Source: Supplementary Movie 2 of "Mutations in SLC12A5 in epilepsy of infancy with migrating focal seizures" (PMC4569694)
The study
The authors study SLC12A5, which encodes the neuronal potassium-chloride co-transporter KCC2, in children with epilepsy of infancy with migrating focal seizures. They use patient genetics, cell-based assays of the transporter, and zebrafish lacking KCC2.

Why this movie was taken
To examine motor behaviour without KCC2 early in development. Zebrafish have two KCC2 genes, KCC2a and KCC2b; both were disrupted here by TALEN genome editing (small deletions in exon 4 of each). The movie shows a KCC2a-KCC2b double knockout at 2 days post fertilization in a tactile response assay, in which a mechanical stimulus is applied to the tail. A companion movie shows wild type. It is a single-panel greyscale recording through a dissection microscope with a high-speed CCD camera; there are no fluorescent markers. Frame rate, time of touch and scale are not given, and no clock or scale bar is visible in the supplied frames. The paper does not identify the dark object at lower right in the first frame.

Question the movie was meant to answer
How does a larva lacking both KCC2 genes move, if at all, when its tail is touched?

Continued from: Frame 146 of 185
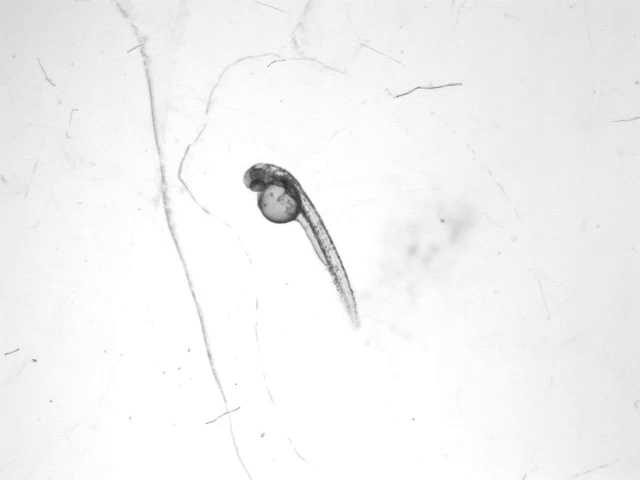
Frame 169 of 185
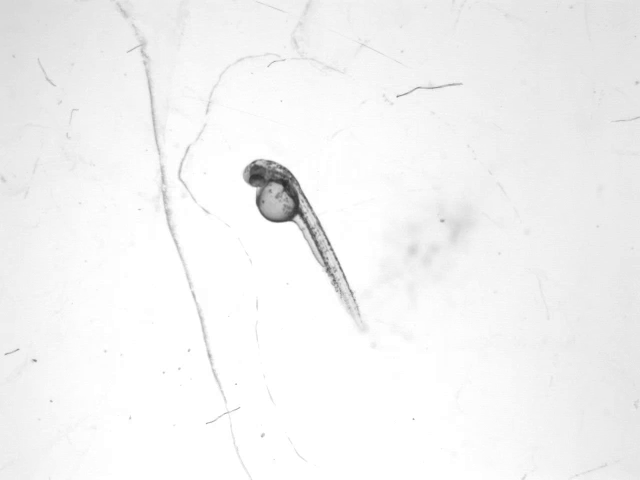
The motor circuit gives one more faint contraction to the same side and then lets the body relax. The partly eased tail curve deepens slightly again toward the yolk side until about frame 154, then opens steadily until the tail is nearly straight around frame 165, and it stays so to frame 169. A small renewed burst of axial muscle activity, followed by relaxation and notochord recoil, probably explains this. The head and yolk dip slightly tailward as the curve deepens and move back as it opens, as a free body should when it flexes and straightens.

No clear bend to the opposite side follows, so this repeated weak bending is not evidence of alternation. The yolk ends less than a tenth of its width farther on, so thrust is negligible. The larva regains its full length, again giving no sign of sustained two-sided contraction. Without KCC2, muscle drive seems to reappear in small pulses rather than a swimming rhythm, though this could also be ordinary late activity as the response runs down.

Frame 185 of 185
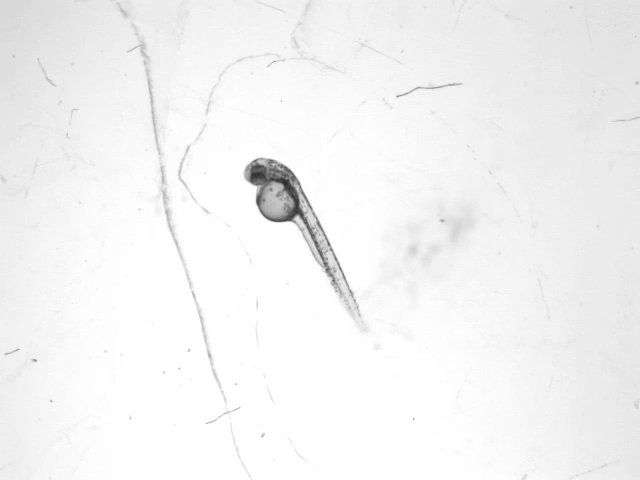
The motor circuit stays quiet to the end of the recording. The larva keeps its straight trunk and tail, full length and position from frame 169 to 185. The head turns at most very slightly, which is too little to count as a contraction. Axial muscle is therefore relaxed, with no new pulse following the weak bends at frames 135 and 154. Drive has probably run down, although earlier pauses ended in fresh bursts, so the response may not be over.

Across the whole movie, this fish without KCC2 responds to the touch, makes a deep first bend and contracts its muscle strongly, so touch sensing and muscle force are at least partly spared. Activity came in irregular bursts, with one brief swim-like phase and a net gain of only about three quarters of a body length. The companion wild type, touched in the same way, turns upright after its first bend and alternates without a break until it leaves the field, so the lost feature here is a sustained, directed rhythm. Faulty chloride-dependent inhibition could explain that poor patterning, but neither left-right timing nor neuronal chloride is visible, and this is one fish of each kind.

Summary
In the touch-escape circuit, known from other work, sensory neurons in tail skin excite spinal and hindbrain neurons that drive axial muscle. Glycinergic inhibition keeps the two sides alternating and depends on the low neuronal chloride that KCC2 normally maintains.

This larva lacks both KCC2 genes. It lies straight until the tool lifts its tail tip around frames 5 to 6 and sweeps the tail aside by frame 9. Muscle then begins bending the front body at frame 10 and forms a deep C at frame 11, which opens by frame 13. Tail reversals follow at nearly every frame from 14 to about 24 and stop by frame 31. With no tool nearby, a slow, held tail bend comes at frames 41 to 46, two quick folds at 57 to 58 and 62, and a held whole-body coil around frames 75 to 80. The coil releases into a slow swim-like phase until about frame 111. After a pause, weak bends peak near frames 135 and 154. The larva is straight and quiet from about frame 165 to 185. Real times are unknown because the frame rate is not given.

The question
The movie answers the question clearly for this one larva, but only partly for the effect of losing KCC2. The larva does move: it makes a deep first bend, then a short run of small fast beats, then irregular bends and coils and one short swim-like run. It ends about three quarters of a body length from where it began. Touch sensing and muscle contraction therefore work, while sustained propulsion is poor.

The companion wild type, touched in the same way, makes a deeper first bend that lasts longer, turns upright within about 15 frames of the touch, and then alternates clearly, one full cycle in about four frames, until it leaves the field. In the 30 frames after contact it travels about 1.8 body lengths, against about 0.4 here, if both were filmed at the same rate. The mutant's response is thus weaker and broken into bursts. Rolling hides its left-right timing, so the movie cannot show whether alternation or inhibition failed, and one fish of each kind cannot show how typical this is.

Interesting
The strong bends at frames 41 to 46, 57 to 62 and 75 to 80 come long after the tool has left, and the first and last are held for several frames. Weak chloride-dependent inhibition may let excitation rebound or outlast its trigger, or these may be spontaneous movements. I am confident of the bends but not of the cause. Motor-nerve recordings after touch in mutants and wild-type siblings, with untouched controls, would separate these.

The fish never shows the lasting shortening of the whole body that blocking glycine receptors produces on touch at this age (PMC7438329). Loss of KCC2 may leave some working inhibition, perhaps by shunting. My confidence is moderate for the absence of lasting shortening and low for the reason, because tilt could hide a brief one. Measuring chloride and glycine responses in spinal neurons of mutants would test it.

The head rolls the same way with each strong bend and with the weak bends near frames 135 and 154. The circuit may repeat one side instead of alternating. My confidence is low, because the head rolls back between bends and fast opposite beats could be missed. Faster filming from two angles, or paired left-right motor recordings, would test it.

The larva stays mostly on its side and twists during bends. The wild type also tilts just after its first bend, with its tail briefly edge-on, but then rights itself and stays upright, so failing to right itself, rather than rolling, is what differs here. It may simply lack the thrust to turn upright, or balance control may be impaired; the link to KCC2 is a guess. Measuring righting in siblings, and after restoring KCC2 in neurons, would test it.

